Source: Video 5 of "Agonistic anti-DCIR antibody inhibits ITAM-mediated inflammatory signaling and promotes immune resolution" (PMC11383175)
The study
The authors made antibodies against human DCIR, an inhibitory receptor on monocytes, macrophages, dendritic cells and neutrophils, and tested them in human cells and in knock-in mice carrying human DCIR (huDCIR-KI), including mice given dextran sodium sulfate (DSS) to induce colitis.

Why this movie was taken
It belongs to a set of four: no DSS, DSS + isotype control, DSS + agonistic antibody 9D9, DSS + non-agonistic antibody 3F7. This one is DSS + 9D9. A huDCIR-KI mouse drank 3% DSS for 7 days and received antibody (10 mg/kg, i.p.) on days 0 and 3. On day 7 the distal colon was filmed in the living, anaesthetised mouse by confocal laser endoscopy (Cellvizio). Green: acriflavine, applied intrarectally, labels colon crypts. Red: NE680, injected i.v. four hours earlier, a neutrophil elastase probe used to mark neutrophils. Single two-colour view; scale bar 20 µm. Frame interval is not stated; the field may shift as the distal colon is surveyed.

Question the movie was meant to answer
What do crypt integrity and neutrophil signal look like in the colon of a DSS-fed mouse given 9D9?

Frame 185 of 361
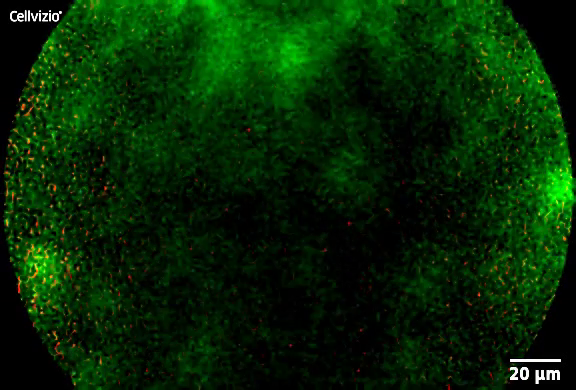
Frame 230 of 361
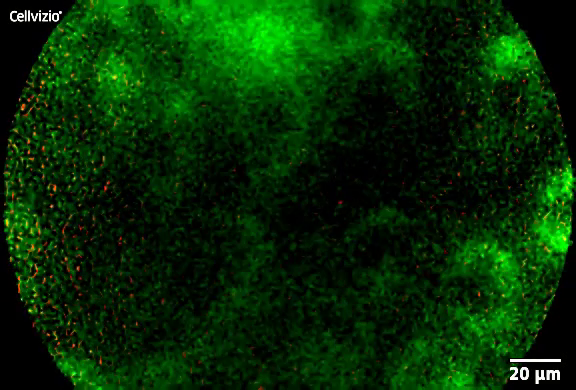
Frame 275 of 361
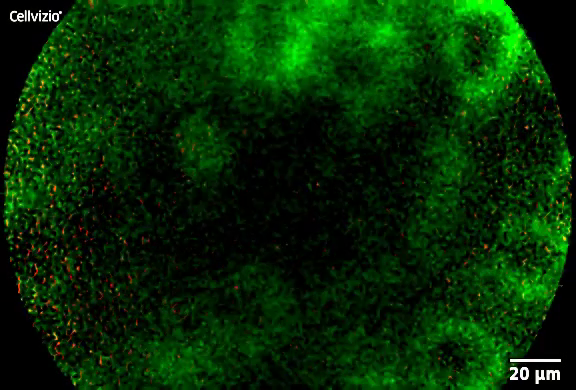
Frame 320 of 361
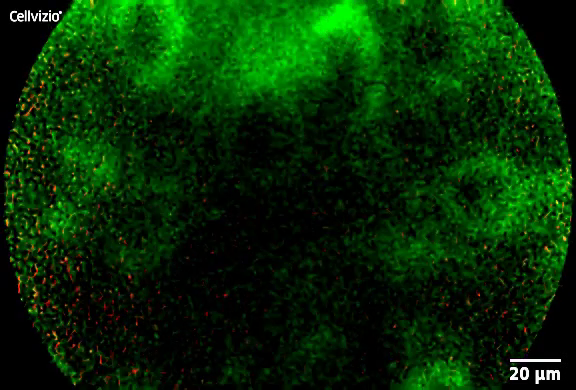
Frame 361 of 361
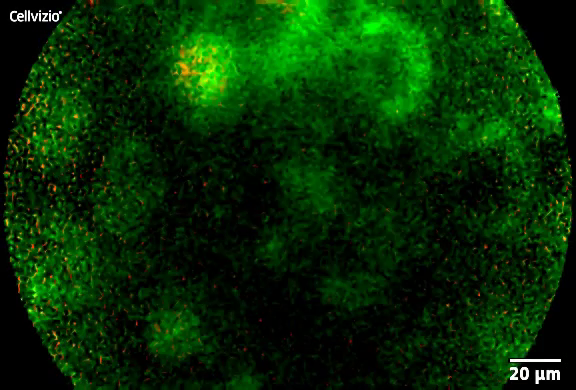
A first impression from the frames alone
A crypt-sized body rich in both NE680 and acriflavine: possible crypt abscess or DNA-rich neutrophil plug. Seen: a rounded body about 24-30 µm across enters and travels inward with the mucosa. It carries far more NE680 than any other structure in the movie, strong acriflavine and no dark lumen. Bright acriflavine-stained mucosa elsewhere (frames 8-42) has no comparable NE680, so simple bleed-through is a poor explanation. Known: NE680 reports elastase cleavage, acriflavine binds nucleic acids, and crypt abscesses occur in colitis. Inference: a crypt packed with neutrophils, or with extracellular DNA and elastase (NET-like material), would give both signals without resolvable cells. It matters because it would be a focal neutrophil lesion persisting under 9D9, although many crypts stay open. Autofluorescent faecal or mucus debris that traps both dyes is the main rival.

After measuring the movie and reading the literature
One inflamed, plugged crypt despite the treatment antibody
Late in the film of the antibody-treated mouse, one round crypt-sized body glows strongly in both the neutrophil-enzyme and tissue-dye colours; it is real and moves with the tissue, and it looks like the filled crypts the authors already show and score as colitis, though what it contains was not tested.

What the body contains is untested: there is no matched histology, probe-free film or depth series. What follows concerns one body in one 9D9 movie.

The first reader saw a round body, bright in both the elastase probe NE680 and acriflavine, entering at the end of the film. It is really there. From frame 323 it is the only compact object in this movie above a red threshold, in 38 of 361 frames. It is about 20 µm across in red and 27 µm in green at half height, a red core in a wider green envelope. It moves with the mucosa, 77 against 76 pixels sideways, less exactly vertically, 26 against 34.

Spill-over from acriflavine is a poor explanation. The reader's argument was weak, because green is clipped in much of the early body and in bright mucosa. By the last frames clipping has nearly gone, and at equal green the body has median red of 77-126 against about 3 elsewhere in the movie.

Similar bodies fill the 3F7 movie, above threshold in 373 of 373 frames, from small luminal cores to discs filling a crypt; the isotype movie has red-dominant ones in 341 of 388. I saw no crypt-filling body without DSS. But that movie counts against a simple reading: small surface patches of similar colour pass the same threshold in 62 of 361 frames, some with unclipped green, and red there rises with green. Size and shape, not colour, set the body apart. Chow chlorophyll is a documented source of deep-red gut fluorescence.

The best reading remains a crypt lumen filled with elastase-active inflammatory material, a crypt abscess, at about 65%. Neutrophil identity is inferred. Extracellular DNA traps cannot be tested here.

The paper already covers this. It links crypt abscesses to severity on endoscopy, shows equivalent bodies as 'Moderate' colitis and in the 3F7 panel, and scores NE680 in the crypt lumen. Its 9D9 scores are low but not zero, so some residual positive crypts are expected. An earlier paper used the same two dyes and a similar score in DSS mice.

What is left is small: the representative 9D9 still, a clean field resembling the start of the film, omits this body, weaker yellowish spots and a second red spot at the top edge. With one movie per group, nothing can be said about treatment effect from the films alone. Matched sections and a probe-free control would settle identity.

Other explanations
1. Autofluorescent or dye-trapping debris or mucus lodged in a crypt, about 25%. For: chow chlorophyll makes mouse gut strongly autofluorescent under 670 nm light; similar-coloured small patches occur in the no-DSS mouse in 62/361 frames; luminal proteases other than elastase predominate in colitis lumen, though whether they cleave NE680 was not tested here. Against: crypt-filling double-positive bodies are frequent in 3F7 and not seen without DSS; colon was saline-washed; the body keeps pace with the mucosa, although a plug of debris held in a crypt would too.
2. Acriflavine bleed-through or display clipping, about 5%. For: in the no-DSS movie red climbs with green. Against: the green-matched test on unclipped pixels in this movie; red-dominant bodies in isotype and 3F7.
3. DNA-rich, NET-like plug specifically (a subtype of the best explanation), about 15%. For: strong acriflavine. Against: acriflavine marks any cell-rich or topically exposed material, and no NET marker was imaged.
4. Edge gain or noise, about 1%. The body stays bright well inside the field. Its dimming could be field gain, focus or bleaching and is not interpreted.

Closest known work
PMC11383175 (source, opened): same type of body, in text that speaks of crypt abscesses; not pictured under 9D9.
PMC7070059 (opened), nearest independent paper: NE680 + acriflavine endomicroscopy in DSS mice, scores NE680 signal in the crypt lumen, with agreement with histology and IHC; treatment is IL22Fc. Its figures were not viewed. It may be the source's reference 54, not confirmed. What is left as new is only that one such body occurs late in the 9D9 representative movie.
PMC9802210 (opened): intravital imaging of neutrophils in DSS mouse distal colon; names crypt abscesses as a feature of DSS colitis; no NE680.
PMC6746801 (opened): elastase probe in experimental colitis; luminal samples show low elastase and mainly pancreatic elastase and trypsin 3, a caution on specificity.
PMC10075996 (opened): chow chlorophyll autofluorescence, supports the debris rival.
PMC5803490 (opened): Cellvizio of mouse colon; no abscess in the passages read.
PMC10151647 (abstract only): NETs in DSS colitis.

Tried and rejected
Bleed-through, clipping, edge noise and free-floating debris were tested. The reader's comparison with frames 8-42 is unsafe alone because green was clipped; a green-matched test on unclipped pixels replaced it, and it holds within this movie only. Came out against the reading: the red threshold alone does not separate this movie from no-DSS (38 against 62 frames of 361), the colour ratio does not either (1.69 against 1.83), red follows green in the no-DSS movie, and vertical motion matches less well (0.71; 26 against 34 px). Only size and shape separate them, and no shape-filtered count of distinct bodies was made. Dimming and between-movie G/R differences were not read as biology.

